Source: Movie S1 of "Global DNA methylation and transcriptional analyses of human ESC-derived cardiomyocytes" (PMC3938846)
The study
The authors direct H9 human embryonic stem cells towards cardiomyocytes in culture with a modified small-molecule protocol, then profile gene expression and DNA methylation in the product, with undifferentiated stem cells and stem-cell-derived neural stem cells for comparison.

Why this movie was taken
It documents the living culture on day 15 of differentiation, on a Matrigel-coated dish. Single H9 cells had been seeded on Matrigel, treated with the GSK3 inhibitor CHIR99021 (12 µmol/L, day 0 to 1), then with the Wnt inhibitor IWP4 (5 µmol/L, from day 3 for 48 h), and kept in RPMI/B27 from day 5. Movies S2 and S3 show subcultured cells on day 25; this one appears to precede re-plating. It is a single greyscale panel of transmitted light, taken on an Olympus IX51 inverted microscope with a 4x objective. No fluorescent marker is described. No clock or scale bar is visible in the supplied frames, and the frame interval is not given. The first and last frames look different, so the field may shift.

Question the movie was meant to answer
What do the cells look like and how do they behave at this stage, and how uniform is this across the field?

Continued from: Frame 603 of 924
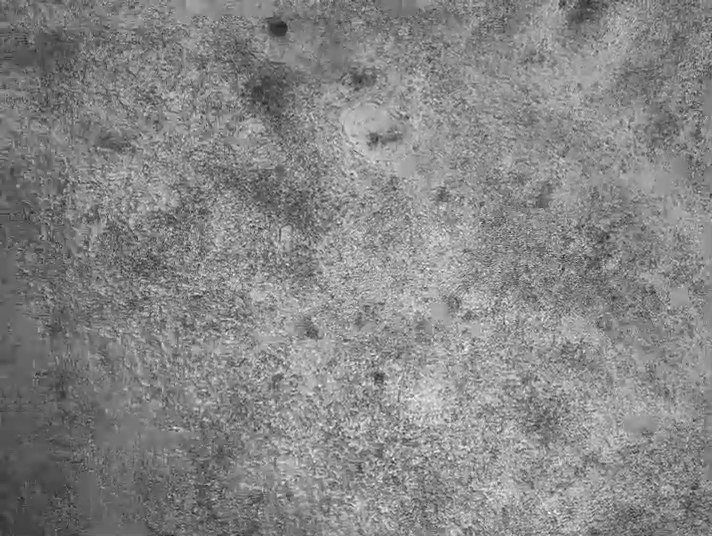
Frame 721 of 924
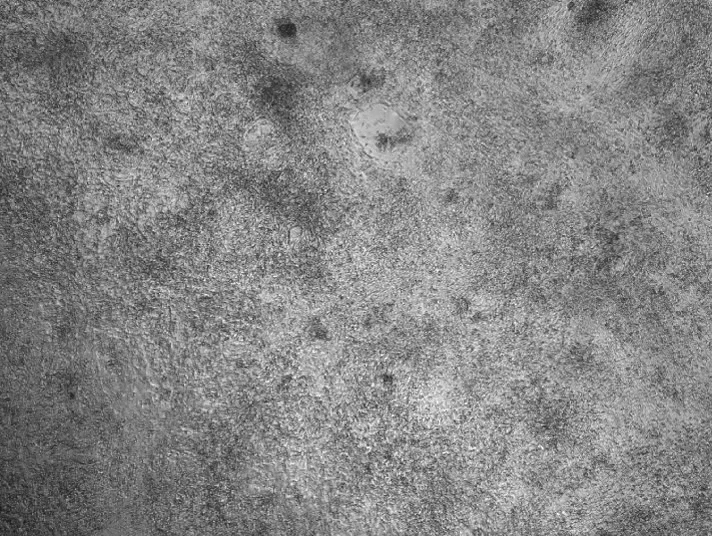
The grainy sheet beats visibly once the dish settles, at about one twitch every 13 frames, the same rate as in the two earlier still regions. The strongest pull and recoil lie in grainy tissue with dark clumps, some way beyond the off-centre domain. Its patches move at different points in the beat, so shortening is coordinated in rate but not simultaneous. One rate in three separate regions favours a coupled sheet with a common pacemaker.

The off-centre domain's disc and branched core, the compact clump and the aligned texture hardly move with the beat. Beating is therefore uneven: grainy tissue carries it, and these structures are probably non-muscle, weakly attached or simply stiff.

With the culture still, grain returns around the off-centre domain but not inside its pale disc, so that smoothness is probably real. The disc has an irregular edge with small dark specks along it, which raises the possibility of a gap, or very thin cells around a retracted core, as well as lifted tissue. The coreless pale area keeps its curved rim and mottled interior. The texture that ran across the travel persists at rest, so aligned or elongated cells are plausible.

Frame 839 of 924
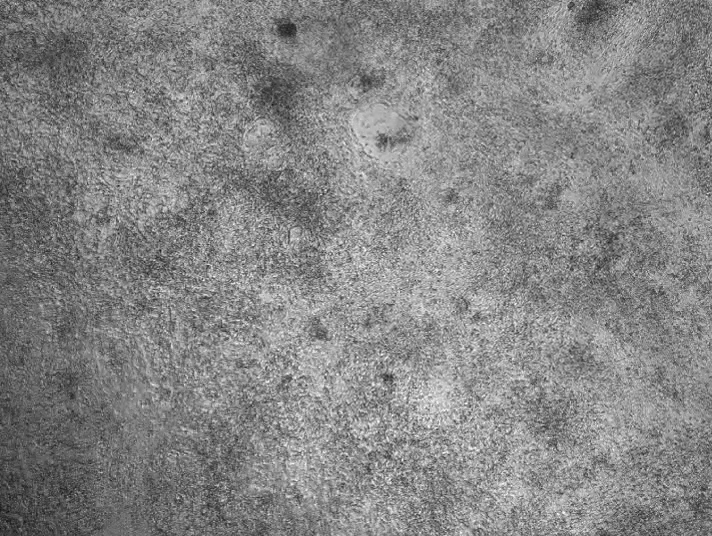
The cells keep beating, and the flicker in the grainy sheet beyond the off-centre domain is that beat: patches and their dark clumps shift and recoil about once every 13 frames, in different directions and at different points in the cycle. Near the end of this stretch the rhythm stretches, with one gap half again as long, and the patches follow together. A single pacemaker slowing or pausing, with the coupled sheet following it, would do this. A change in the camera's timing could mimic it, so I hold it lightly.

The off-centre domain's disc and core and the compact clump stay almost still through these beats, and the coreless rounded area moves only slightly. The twitch does not visibly pull the domain open or close it: its smooth disc neither fills with grainy cells nor widens, so its border is probably in mechanical balance over this time. That would suit a settled gap, thin cells around a retracted core, or a stable lifted patch, set within beating tissue rather than driving it.

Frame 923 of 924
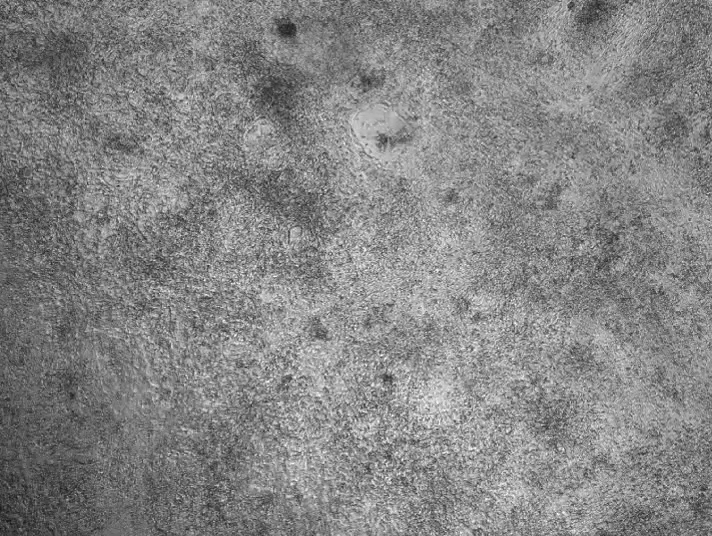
The sheet ends the movie still beating, about five times in this stretch, at a slightly slower pace of roughly one twitch every 15 frames. The grainy patches all follow the slower pace, as a coupled sheet should if its pacemaker has slowed, although a shift in camera timing could give the same result. Their pull and recoil keep about the same strength, and recoil is complete, so spacing between landmarks is unchanged on average.

The compact clump and the off-centre domain hardly move with the beat, and the coreless rounded area does so only weakly. Contracting cells therefore lie mainly in parts of the grainy sheet, not in the dense cores or smooth discs. Rhythmic, self-recoiling motion is strong evidence for functioning cardiomyocytes, but still tissue cannot be called non-cardiac: its cells may be immature, weakly attached or stiffened by overlying material.

The day-15 culture is thus a continuous but uneven sheet, beating in patches around quieter domains. Local tension, lifting or mixed cell types could underlie those domains, and their unchanged outlines do not separate them.

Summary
The protocol steers human embryonic stem cells first to mesoderm, by stabilising β-catenin, and then toward a cardiac fate, by blocking Wnt secretion. The movie shows that it worked at least in part: by day 15 the culture beats. The frame interval is unknown, so times are frame numbers.

The cells form a nearly continuous, grainy sheet of uneven thickness. From frame 1 to about 157 roughly three quarters of it twitches, once every 13 frames, with local strain of about 1–3% in the strongest patches and full recoil. The dish then travels until about 245, exposing rounded domains that already exist; the first region's rhythm can be followed beneath the travel until about 200. The sheet rests until about 507, travels again until about 605, and rests to 923. Both later regions beat at the same rate, but more weakly and in a third or so of the field. After about 826 the pace slows to roughly one beat every 15 frames, unless camera timing changed. The large differences between first and last frames reflect different regions, not remodelling.

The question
The movie answers this well for behaviour and partly for identity. The cells beat spontaneously and regularly. One rate across three regions suggests a coupled sheet, while graded timing of shortening in frames 1 to 155 suggests a spreading wave mixed with passive stretch; in other cardiac sheets, excitation spreads from one region while contraction starts at several sites [PMC7511828].

Uniformity is poor. Beating is strong in the first region and patchy later. The oval with cords (1), the dense clumps and small domain (353) and the off-centre domain and aligned texture (721, 923) hardly move with the beat. Rhythmic recoil is strong evidence for cardiomyocytes, but without a marker their proportion, and the identity of still tissue, cannot be judged.

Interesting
1. The beat is coupled in rate but not simultaneous (1 to 155, 249 to 505, 615 to 923), and slows near the end. I am confident of the beating, fairly confident of the shared rate, and unsure of the slowing and the pacemaker's place. Calcium or voltage imaging with known frame times would map the wave; a gap-junction blocker should break the common rate.

2. Rounded domains recur at several sizes (187, 353, 593), and those seen at rest are mechanically quiet within beating tissue. Steady tension may have gathered cells, the sheet may lift over fluid, or non-muscle cells may fill them. Cause is uncertain. Confocal height maps would reveal lifting, and troponin T and vimentin staining would show which cells they hold.

3. The off-centre domain has a smooth interior and a stable, irregular edge (593, 923) that the nearby beat does not open. It could be a gap, very thin cells or lifted tissue. Confidence in the smoothness is moderate. Nuclear and membrane dyes would show whether cells cover it; actin staining would test whether the aligned texture nearby marks elongated cells.

